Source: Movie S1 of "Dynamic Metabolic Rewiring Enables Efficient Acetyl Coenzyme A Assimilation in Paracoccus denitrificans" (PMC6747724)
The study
This bacterium's genome encodes two pathways for building biomass from acetyl-CoA, the ethylmalonyl-CoA pathway (key enzyme Ccr) and the glyoxylate cycle (key enzyme Icl). The authors use enzyme assays, inhibition, gene deletions and fluorescent reporters to ask what each pathway does during growth.

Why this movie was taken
To follow both enzymes continuously in individual cells after a change of carbon source. The strain (Pd1222 background) carries ccr::ccr-mCherry and icl::icl-Cerulean, fusions replacing the native genes. Cells grown on succinate were trapped in a microfluidic device at 30°C and continuously flushed with minimal medium containing acetate as the sole carbon source. Three panels show the same field: left, phase contrast (Ph3); middle, Ccr-mCherry (RFP, red); right, Icl-Cerulean (CFP, cyan). Images every 2 h, 0 to 46 h, time printed on frames. Scale bar 3 µm. The paper does not say whether display brightness is scaled identically in all frames.

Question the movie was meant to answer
How do growth and the levels of the two reporters change over time on acetate, and do individual cells behave alike or differently?

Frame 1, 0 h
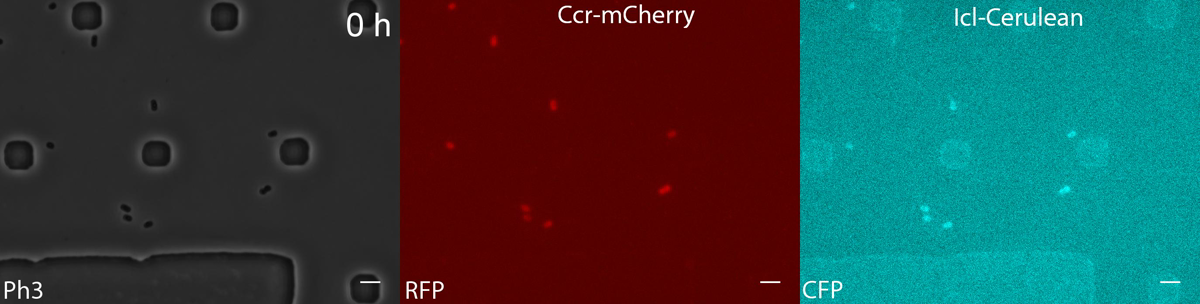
These short rods of *P. denitrificans* have just lost succinate, a C4 acid that feeds the TCA cycle directly, and must now build themselves from acetate. Acetate enters metabolism as acetyl-CoA, but the TCA cycle burns both of its carbons to CO2, so growth needs a route that replaces the C4 intermediates drawn off for biosynthesis. The glyoxylate cycle does this by having Icl split isocitrate into succinate and glyoxylate, bypassing the CO2-releasing steps. The ethylmalonyl-CoA pathway is longer: Ccr reduces and carboxylates crotonyl-CoA, and the pathway ultimately yields C4 acids while fixing CO2. Because each fusion replaces its native gene, its signal reports the amount of that enzyme, though not its flux.

At this moment the cells are sparse, single or in close pairs, between the chamber's pillars. Most already show some Ccr-mCherry, unevenly: in the close-up, one rod is clearly brighter than its neighbour, and its faint two-lobed shape may mean it is nearing division. Succinate-grown cells thus probably carry a basal Ccr pool. Icl-Cerulean is weak over a high background, so low Icl and autofluorescence cannot be separated here. The experiment asks which enzyme rises, when growth resumes, and whether all cells respond alike.

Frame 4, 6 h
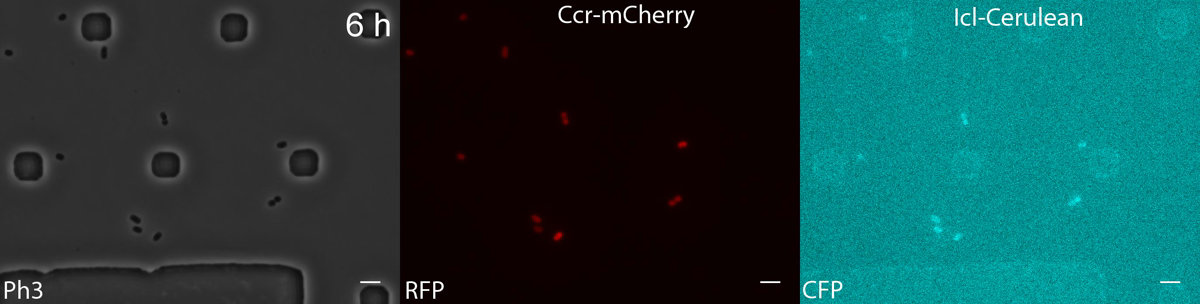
Six hours into acetate, the cells are still in lag: total cell area has risen only about a tenth and there are almost no new cells. The clearest progress is division already under way. The two-lobed rod below the right-hand pillar, which I guessed was nearing division, has deepened its constriction, and the rod above the central pillar now narrows into two kinked lobes. Both are probably finishing a cycle begun on succinate, because septation needs far less new biomass than growth does.

Meanwhile some cells appear to be accumulating Ccr. Absolute brightness is unreliable because the Ccr display seems to be rescaled as its background darkens, but the ranking of cells changes within frames: the rod beside the right-hand pillar, dim at first, is among the brightest by 4 h, as is one near the chamber wall, while others stay faint and the initially brightest rod, below the right-hand pillar, is overtaken. Induction therefore seems to start at different times or rates in different cells. Icl-Cerulean shows no comparable rise. Ccr probably leads the response, as it does in batch cultures of this strain (PMC10370305), letting C4 synthesis begin before growth can resume.

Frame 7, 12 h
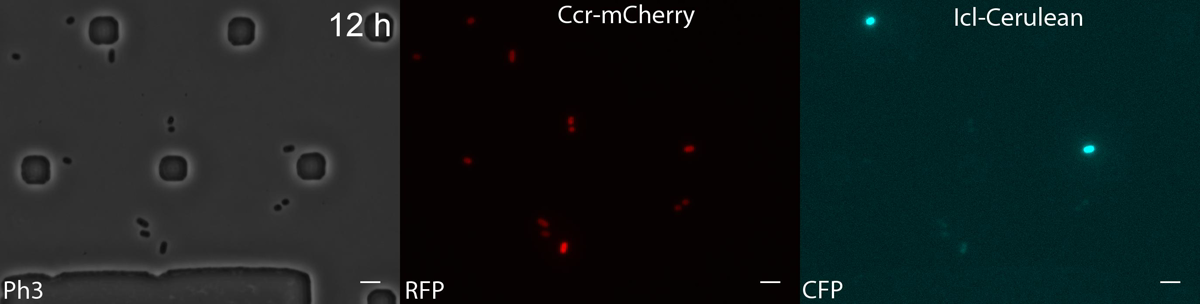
Individual cells now switch on the glyoxylate cycle's key enzyme, and they do so abruptly and out of step. Between 8 and 10 h, Icl-Cerulean rises from near background to intense in just two cells, one by the right-hand pillar and one by an upper pillar, while their neighbours get the same acetate flow. The rest seem to fade mainly because the display rescales to these two; only the Ccr-rich rod near the chamber wall still stands out slightly at 12 h, perhaps an early rise.

Ccr level does not predict who switches. One Icl-high cell had strong Ccr, the other only faint Ccr, and the brightest Ccr cell remains Icl-low. In this species Icl expression depends on a working ethylmalonyl-CoA pathway (PMC10370305), so a little Ccr may be enough and abundant Ccr is not sufficient; each cell probably crosses its own regulatory or metabolic threshold.

Growth is beginning, unevenly. The Ccr-richest rod, near the wall, lengthens by about a third since 6 h, from 1.4 to 1.9 µm; the right-hand pillar rod and its neighbours gain less, and several hardly change. The lobes above the central pillar and the pair below the right-hand pillar separate, probably late division. Neither Icl-high cell has divided or outgrown the Icl-low wall rod, so induction brings no visible growth benefit yet.

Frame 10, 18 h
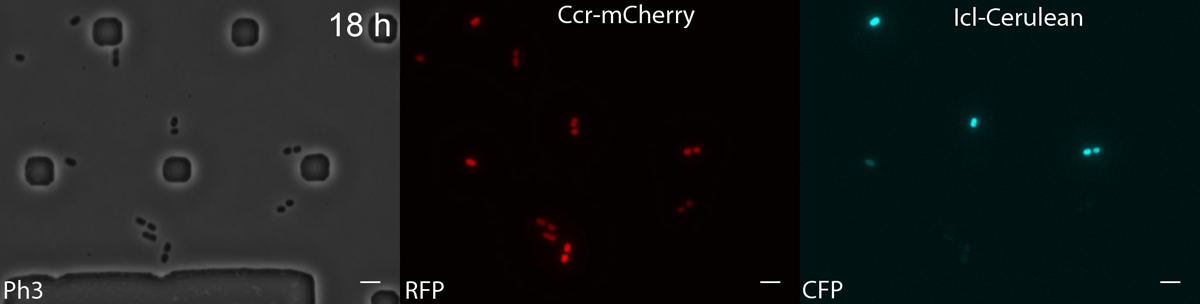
Growth is now clear in most cells, with and without a visible Icl switch. By the right-hand pillar, the Icl-high rod elongates, constricts by 16 h and becomes two separated, still Icl-rich daughters by 18 h, so the fusion protein passes to both. The Ccr-rich rod near the chamber wall also lengthens and divides, as does a rod in the neighbouring pair, yet these remain Icl-low; the rod below the upper-left pillar constricts too. High Icl is therefore not needed for this first division, which the ethylmalonyl-CoA pathway probably supports. Nor is it sufficient: the other early Icl-high cell has not divided. The pair below the right-hand pillar, now dim for both enzymes, has hardly lengthened since it separated, so some cells are still in lag.

Two more cells switch: the rod by the left pillar rises moderately from about 14 h, and the upper sister above the central pillar becomes intense by 18 h. Her sister, with similar Ccr, stays dark, so shared ancestry and surroundings do not synchronise induction, which suggests a stochastic step. My guess of an early Icl rise near the wall has not held up.

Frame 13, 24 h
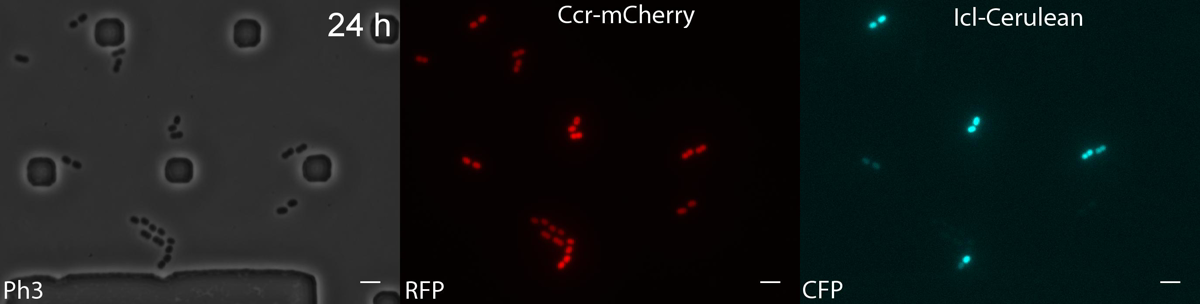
The population is now growing slowly on acetate, its total cell area up by about a third since 18 h, and growth still does not depend on a cell's Icl state. The upper-pillar cell, Icl-high since about 10 h, finally divides by 22 h, and the Icl-high sister above the central pillar follows by 24 h. Both daughters of each stay Icl-rich, and the right-hand pair is already constricting again. Yet the Icl-low row near the wall multiplies at least as readily, presumably on the ethylmalonyl-CoA pathway, and the dark central sister constricts too.

The wall lineage shows how local the switch is. One Ccr-rich sister acquires moderate Icl by 20 h and constricts with similar signal in both halves at 22 h; by 24 h one daughter is intense and the other only dim. Unequal inheritance cannot easily explain this, so the bright daughter probably began strong synthesis on her own. The left-pillar cell divides into two modestly Icl-positive daughters without such a jump, so intermediate levels do not commit a cell to rapid induction.

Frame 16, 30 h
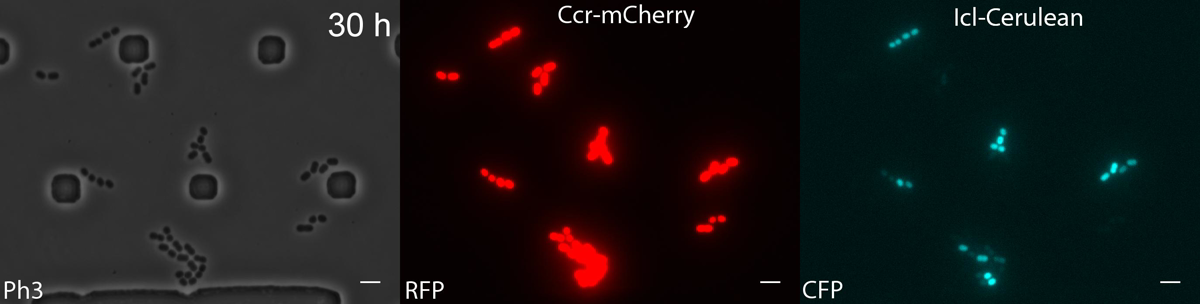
The Icl switch keeps spreading, cell by cell, through a population whose growth is gradually quickening: cell area rises by about half in these 6 h. Beside the left pillar, two modestly Icl-positive cells become four by 28 h, all dim; by 30 h one adjacent pair, probably sisters, is clearly brighter than the other. An intermediate state can therefore precede a delayed rise, and the shared rise suggests that their mother passed on a regulatory state as well as protein. In the wall colony the intense cell divides into two bright daughters by 28 h, while several previously dark cells nearby begin accumulating Icl.

The high state is heritable but not uniform: all four upper-pillar descendants stay bright, whereas the right-pillar four differ noticeably, probably through unequal synthesis or dilution. The dark central sister's daughters and the pair below the right pillar remain Icl-low, yet this pair's upper-right member divides, so the ethylmalonyl-CoA pathway presumably still supports growth. The abrupt Ccr-mCherry saturation in every cell at 30 h coincides with a jump of the whole field by about 3 µm, so it is probably changed exposure or display, not synchronous induction.

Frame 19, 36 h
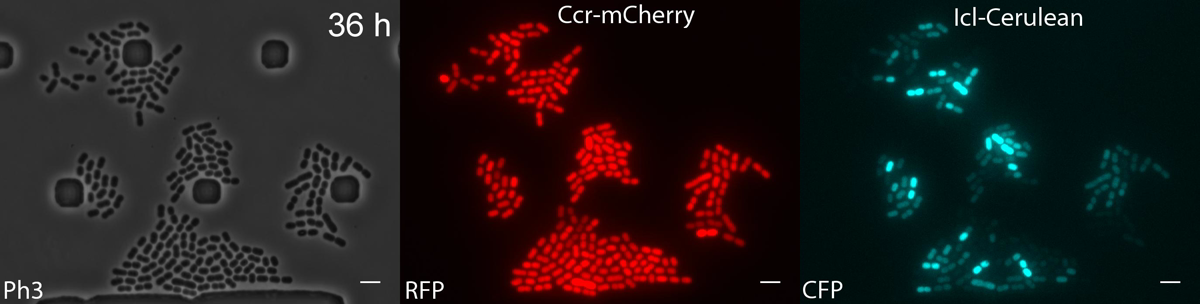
Growth now speeds up sharply and almost in step across separate microcolonies. About 51 cells become about 67 by 32 h, 118 by 34 h and 250 by 36 h, total cell area doubling in about 2 h by the last step, and cells look longer and fuller by 34 h. Icl-low groups, such as that below the upper-left pillar, accelerate while still dark, so high Icl did not trigger this. A shared metabolic adaptation is possible, but so is an unnoticed change in culture conditions, since the field jumped and the Ccr signal changed abruptly just before.

Fast division also exposes the Icl high state as reversible: by 36 h the right-pillar descendants, among the brightest at 34 h, are all dim and many above the upper-left pillar have faded, while other colonies still hold intense cells in the same frame. Synthesis there probably fell and growth diluted the inherited protein. In the wall colony one Icl-intense cell elongates from about 2 to 3 µm without dividing and fades too, yet stays the Ccr-brightest cell, so the two enzymes are controlled separately. Meanwhile, the formerly dark group below the upper-left pillar gains several bright cells. Ccr now differs too: the wall colony's tip nearest the central pillar holds Ccr-dim, Icl-low cells that have nevertheless multiplied. Display changes preclude judging absolute decline.

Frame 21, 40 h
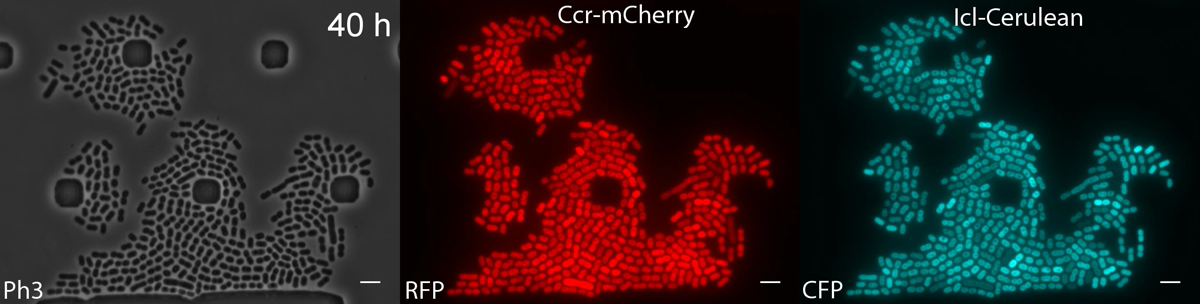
The population has moved from scattered Icl-high cells to almost universal Icl expression. By 38 h, Icl-Cerulean stands well above background in about nine cells in ten, including most of the formerly dark wall colony and the faded right-pillar lineage, and by 40 h in nearly all. Background falls relative to the cells and the spread between bright and dim cells narrows, so rescaling alone cannot explain this. Synthesis probably rose across lineages through a shared metabolic cue, making the earlier fade at the right pillar temporary.

The rise arrives as growth slows. Microcolonies expand and the central and wall groups merge, but total cell area gains about 44% by 38 h and only about 11% by 40 h, while cell number still rises by about 60% and then 25%, so cells divide into shorter ones. High Icl thus accompanies the end of fast growth here; in batch culture, cells unable to induce Icl grow on acetate at half speed (PMC10370305), so modest Icl, masked by intense cells at 36 h, may already have helped.

A few cells stay outside this response. The Ccr-bright filament at the wall, Icl-rich at 34 h, lengthens slightly and becomes Icl-poor relative to its neighbours. Long undivided rods below the right pillar and at the outer edge of the upper-left colony are Ccr-dim with almost no Icl, probably impaired cells.

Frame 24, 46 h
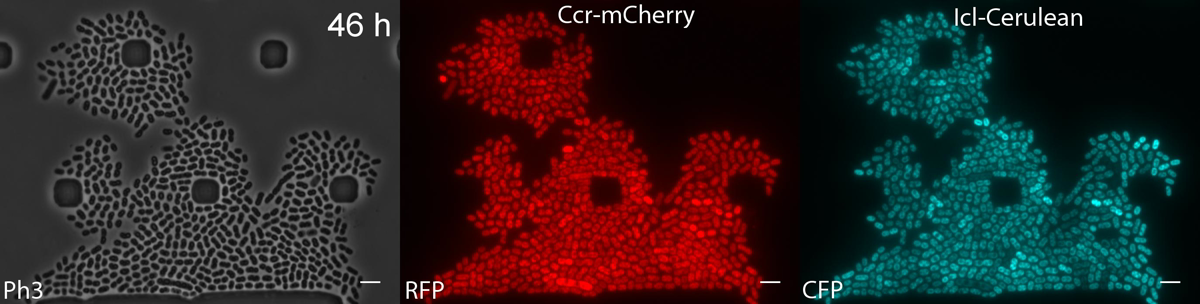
Growth on acetate has largely stalled, although both enzymes are still present. Cell area rises only about a fifth and cell number about a quarter over these 6 h, against a doubling in 2 h earlier; colony outlines barely advance and many recognisable cells stay in place. Cells remain shorter than at 36 h, about 1.0-1.1 instead of 1.2 µm, suggesting that divisions finished as elongation slowed. The upper-pillar colony stalls beside open space, so crowding alone cannot explain it; a shared limit in nutrient or oxygen supply is possible. High Icl is thus not sufficient for fast growth. The long rod below the right pillar, poor in both enzymes, is gone by 42 h and fine debris lies nearby, so it probably lysed.

Meanwhile, both enzymes are displaced from parts of the cytoplasm: dark Icl spots, few and small at 40 h, become common by 42 h and persist to 46 h. Many coincide with refractile, phase-bright inclusions that appear over the same period. These are therefore probably polyhydroxybutyrate granules, a known *Paracoccus* store made from acetyl-CoA and linked to its level (PMC8353029), implying that carbon uptake outpaces growth; nucleoid exclusion would not explain the refractility. Scattered Icl-bright cells persist among dimmer neighbours, so heterogeneity remains, but shifting display brightness prevents judging average enzyme decline.

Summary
*P. denitrificans* moved from succinate to acetate must make C4 intermediates from acetyl-CoA, through the ethylmalonyl-CoA pathway (Ccr), the glyoxylate cycle (Icl) or both. Cells began with some Ccr-mCherry and little distinguishable Icl-Cerulean. For 6 h they barely grew, finishing earlier divisions and adjusting Ccr individually; the Ccr-richest rod was lengthening clearly by 12 h, others later. Two cells switched Icl on strongly at 8-10 h, and others followed singly over the next 20 h. From about 14-18 h, Icl-high and Icl-low cells both divided, slowly but gradually faster. Ccr was present throughout, so the ethylmalonyl-CoA pathway probably supported the Icl-low cells. Between 32 and 36 h growth accelerated across separate microcolonies, to a doubling in about 2 h, while many cells were still Icl-low and one formerly bright lineage had dimmed. By 38-40 h nearly every cell showed Icl, just as growth slowed. Growth largely stalled by 44-46 h, with both enzymes present, cells shorter and refractile inclusions probably reflecting stored carbon.

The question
The movie answers partly. Growth is clear: lag (0-6 h, longer in many cells), slow growth (12-30 h), acceleration (32-36 h), slowing (36-40 h), then near-stall (40-46 h). Individuality is also clear for Icl: two intense cells among dark neighbours at 12 h, sisters differing at 18 h, mixed colonies at 24 and 36 h, and near-universal but still uneven expression at 40-46 h. Ccr is more uniform and present from the start, though it also varies. Population-average enzyme changes are not settled, because display brightness shifts, notably for Ccr at 30 h. Nor are pathway roles: the reporters show enzyme amount, not flux, and "Icl-low" does not mean no Icl.

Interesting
1. The Icl switch is abrupt and unsynchronised between sisters (18, 24 h), yet high states often pass to daughters and can fade (right-pillar lineage, 36 h). Icl induction needs the regulator RamB and an active ethylmalonyl-CoA pathway (PMC10370305), so cells may cross a threshold in a pathway intermediate, perhaps with feedback, and lose Icl by dilution. I am confident of the heterogeneity, less so of the mechanism. Lineage tracking with fixed exposure, a constitutive reporter and a *ramB* mutant would test it.

2. Separate colonies accelerate together before Icl becomes universal (32-36 h). The field jumped by about 3 µm and Ccr brightness changed at 28-30 h, so a change in medium, oxygen or temperature is as plausible as a shared metabolic cue. I am confident of the timing, unsure of the cause. Replicate chambers, logged conditions and *icl* or *ccr* deletion strains would separate these.

3. Refractile, Icl-excluding spots spread as expansion stalls (40-46 h), probably polyhydroxybutyrate from surplus acetyl-CoA. Because they are phase-bright and exclude Ccr too, my confidence is fairly high. Nile red with DNA staining, and a *phaC* mutant, would distinguish granules from nucleoids.

